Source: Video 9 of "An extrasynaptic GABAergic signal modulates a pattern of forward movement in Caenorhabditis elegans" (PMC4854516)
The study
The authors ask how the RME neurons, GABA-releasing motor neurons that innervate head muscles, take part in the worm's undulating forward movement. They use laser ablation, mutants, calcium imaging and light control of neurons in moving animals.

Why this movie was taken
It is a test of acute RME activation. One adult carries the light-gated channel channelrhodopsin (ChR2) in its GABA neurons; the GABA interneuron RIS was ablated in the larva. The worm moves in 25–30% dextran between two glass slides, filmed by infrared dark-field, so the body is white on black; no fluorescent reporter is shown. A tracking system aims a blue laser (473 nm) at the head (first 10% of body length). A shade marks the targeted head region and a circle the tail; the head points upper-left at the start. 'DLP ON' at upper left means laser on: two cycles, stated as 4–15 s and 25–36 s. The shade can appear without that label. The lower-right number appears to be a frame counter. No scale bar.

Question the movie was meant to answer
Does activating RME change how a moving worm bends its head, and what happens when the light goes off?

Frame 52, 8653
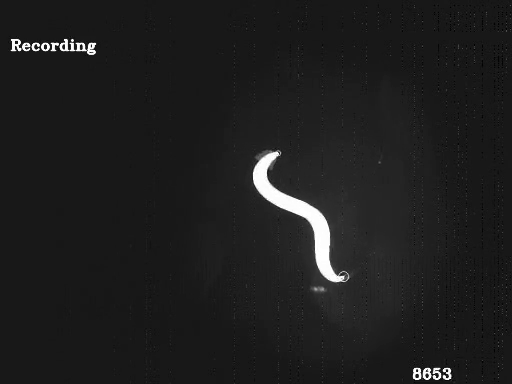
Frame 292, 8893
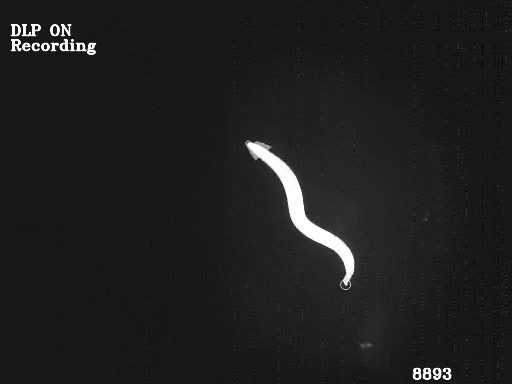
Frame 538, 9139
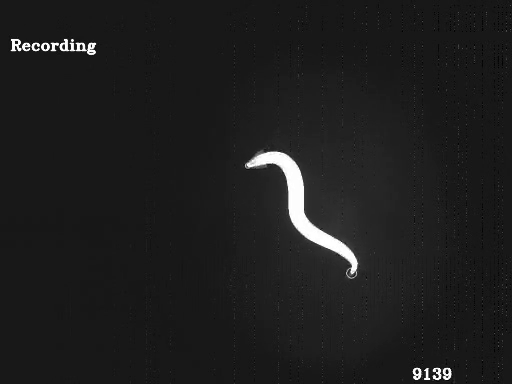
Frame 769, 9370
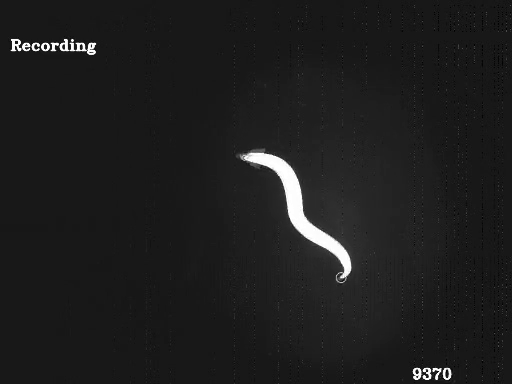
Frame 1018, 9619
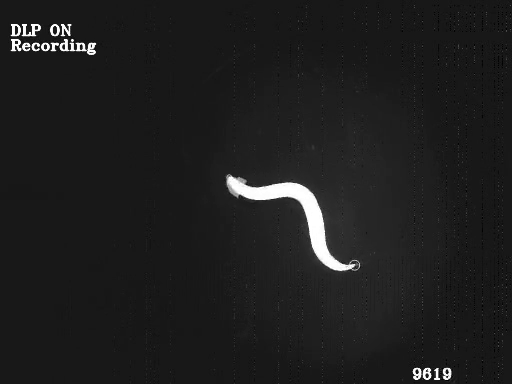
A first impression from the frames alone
Bending tempo jumps near first light onset, outlasts that light by 10 s, and ends soon after the second light. Seen: bends recur about every 66 frames before light. They recur about every 45-50 frames through light 1, the unlit gap and most of light 2, as the regular kymograph teeth also show, then about every 60-75 frames after light 2. Head depth returned within about 2 s of the first light-off but tempo did not, so the two variables separate. Inference: light, or a coincident event, switched the worm into a faster state lasting tens of seconds. Blue-light sensing or arousal fits this persistence better than GABA release from RME, which should stop with the light. A spontaneous speed change is possible because there are only about two cycles of baseline.

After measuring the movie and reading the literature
Worm's faster bending outlasts the light pulse
In one worm, bending became about 1.4 times faster within a second of the first of two blue-light pulses and stayed fast for about 32 seconds, through a dark gap in which the head bends had mostly regained their depth; a single speeding in a single animal, with two baseline cycles, cannot show that the light caused it.

A worm swimming in thick fluid passes bends from head to tail. The paper uses this movie to show that lighting the RME neurons makes head bends shallower and that they recover afterwards. Tempo, which the first reader flagged, behaves differently.

The limits come first. This is one worm, two baseline cycles and two light pulses. Tempo rose at one of two onsets, the worm being already fast at the second, and fell at one of two light-offs. The tests that could name a cause are not in these files.

I traced the midline in every kept frame and timed the bends. A cycle takes 66 frames (2.2 s) before light, 48.5 in the first light, 47.0 in the dark gap and 46.7 in the second light, with a ragged patch. The body agrees with the neck. The step comes about 0.6 s after the label appears.

At the first light-off, head swings nearly double, from 6.4 to 11.4, and the period does not move. That separates depth from tempo within the fast stretch. The separation is not perfect: the gap averages only 85% of baseline depth, about two gap cycles match baseline depth, and the deepest bending of the film goes with its slow stretches.

Forward travel did not quicken in the first light, 0.057 body lengths per second before and 0.043 during. This agrees with the paper's lower speed and efficiency under light and argues against a hidden frame-rate change. It also sits poorly with simple escape.

Was light the cause? The film opens with the worm leaving a deep bend, and the last slow stretch runs into another as haze nears the head. Video 8 holds one speeding of up to 1.58-fold with no light switch within 3 s. Against drift, this step is abrupt and close to onset, and the paper's Fig 6B, another ChR2 trial, seems to show cycles of about 2 s before light and 1.5 s in it. That is by eye and shows nothing after light off.

If light did it, the carrier need not be RME. Blue light speeds worms through LITE-1, with after-effects in some strains (PMC12135013). I found no no-retinal or lite-1 control in the passages read.

Seen: a faster tempo that outlasted the first pulse in one worm. Untested: cause and mechanism. Timing bends in the authors' existing ChR2 trials, including the unc-25 mutants that lack GABA, would separate drift from light, and GABA from arousal.

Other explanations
(1) Ordinary drift of tempo linked to turning (about 42%). For: the movie opens with the body leaving a deep bend and the final slow stretch leads into another, so both slow stretches adjoin turns; Video 8 slows from 51 to 94 frames around an unlit deep bend and elsewhere speeds up to 1.58-fold without a light switch nearby. Against: two full slow cycles follow the opening bend without gradual speeding; the step falls 0.6 s after onset; no step exceeds 15% at the 18 crossings of this movie more than 3 s from a switch, though those all lie in the fast stretch or its edges; Fig 6B shows no turn. (2) Amplitude sets tempo (about 10%). For: the paper's Fig 7C, wave speed falls with deeper bending; the bend-threshold oscillator (PMC8560089); before and after the fast stretch the head bends deepest, the gap reaches only 85% of baseline depth, and whole-body bending is lower throughout it (rms 3.7 against 4.2); over all cycles before frame 1108 the correlation is weakly positive (0.29, p = 0.06). Against: head swing nearly doubles from light 1 to the gap with no slowing (48.5 to 47.0); inside the fast stretch the correlation is 0.13, p = 0.41 (overlapping cycles); two depth-matched gap cycles stay at 51 and 47. (3) Surroundings: haze enters near the head from about frame 1078, which may explain the late slowing and turn; it says nothing of the onset. (4) Frame-rate artefact (under 5%): no repeated frames, and forward speed per frame did not rise with tempo.

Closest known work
Nearest: PMC12135013 (passages opened): 470 nm light speeds crawling about 4-fold via LITE-1, 1.2-fold in lite-1 mutants; PVT::LITE-1 animals return late, by about 40 s, and unc-47 (GABA transport) mutants speed up after light off. Same: blue-light speeding that can outlast light. Differs: whole-plate 30 s light, crawling speed, no ChR2. Left as new: only the description that, in one RME::ChR2 worm, bend tempo stayed high in the dark while head depth changed. PMC4854516 (source, opened in part): amplitude effect; tempo and its persistence not reported in what was read. PMC7986531 (passages opened): impaired GABA transmission lowers undulation frequency; opposite manipulation, body neurons. PMC8560089 (passages opened): relaxation oscillator and phase shifts from brief head inhibition; no lasting tempo state in the passages. PMC10550322 (abstract only): a 5 s electric shock raises speed for more than 1 minute.

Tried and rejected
Line-kymograph artefact: rejected, periods agree at most body positions. Whole-body phase in the first 30 frames ran backwards (the hooked posture), so epoch means from it (0.31 Hz) were set aside for zero crossings. My first wording, that head depth had fully returned in the gap, was dropped after the swing count. Chance test: in Video 8, 4 of 43 crossings far from switches (one episode) show a speeding of 1.4-fold or more, and 0 of 18 in this movie; so such steps are uncommon but do occur. Duplicated frames: none. Frame-difference spikes near every 250 frames occur in both movies, probably video keyframes. Fig 6B as this movie's second light: rejected on posture and period. Forward speed in the gap could not be measured, as the debris left view by frame 400.

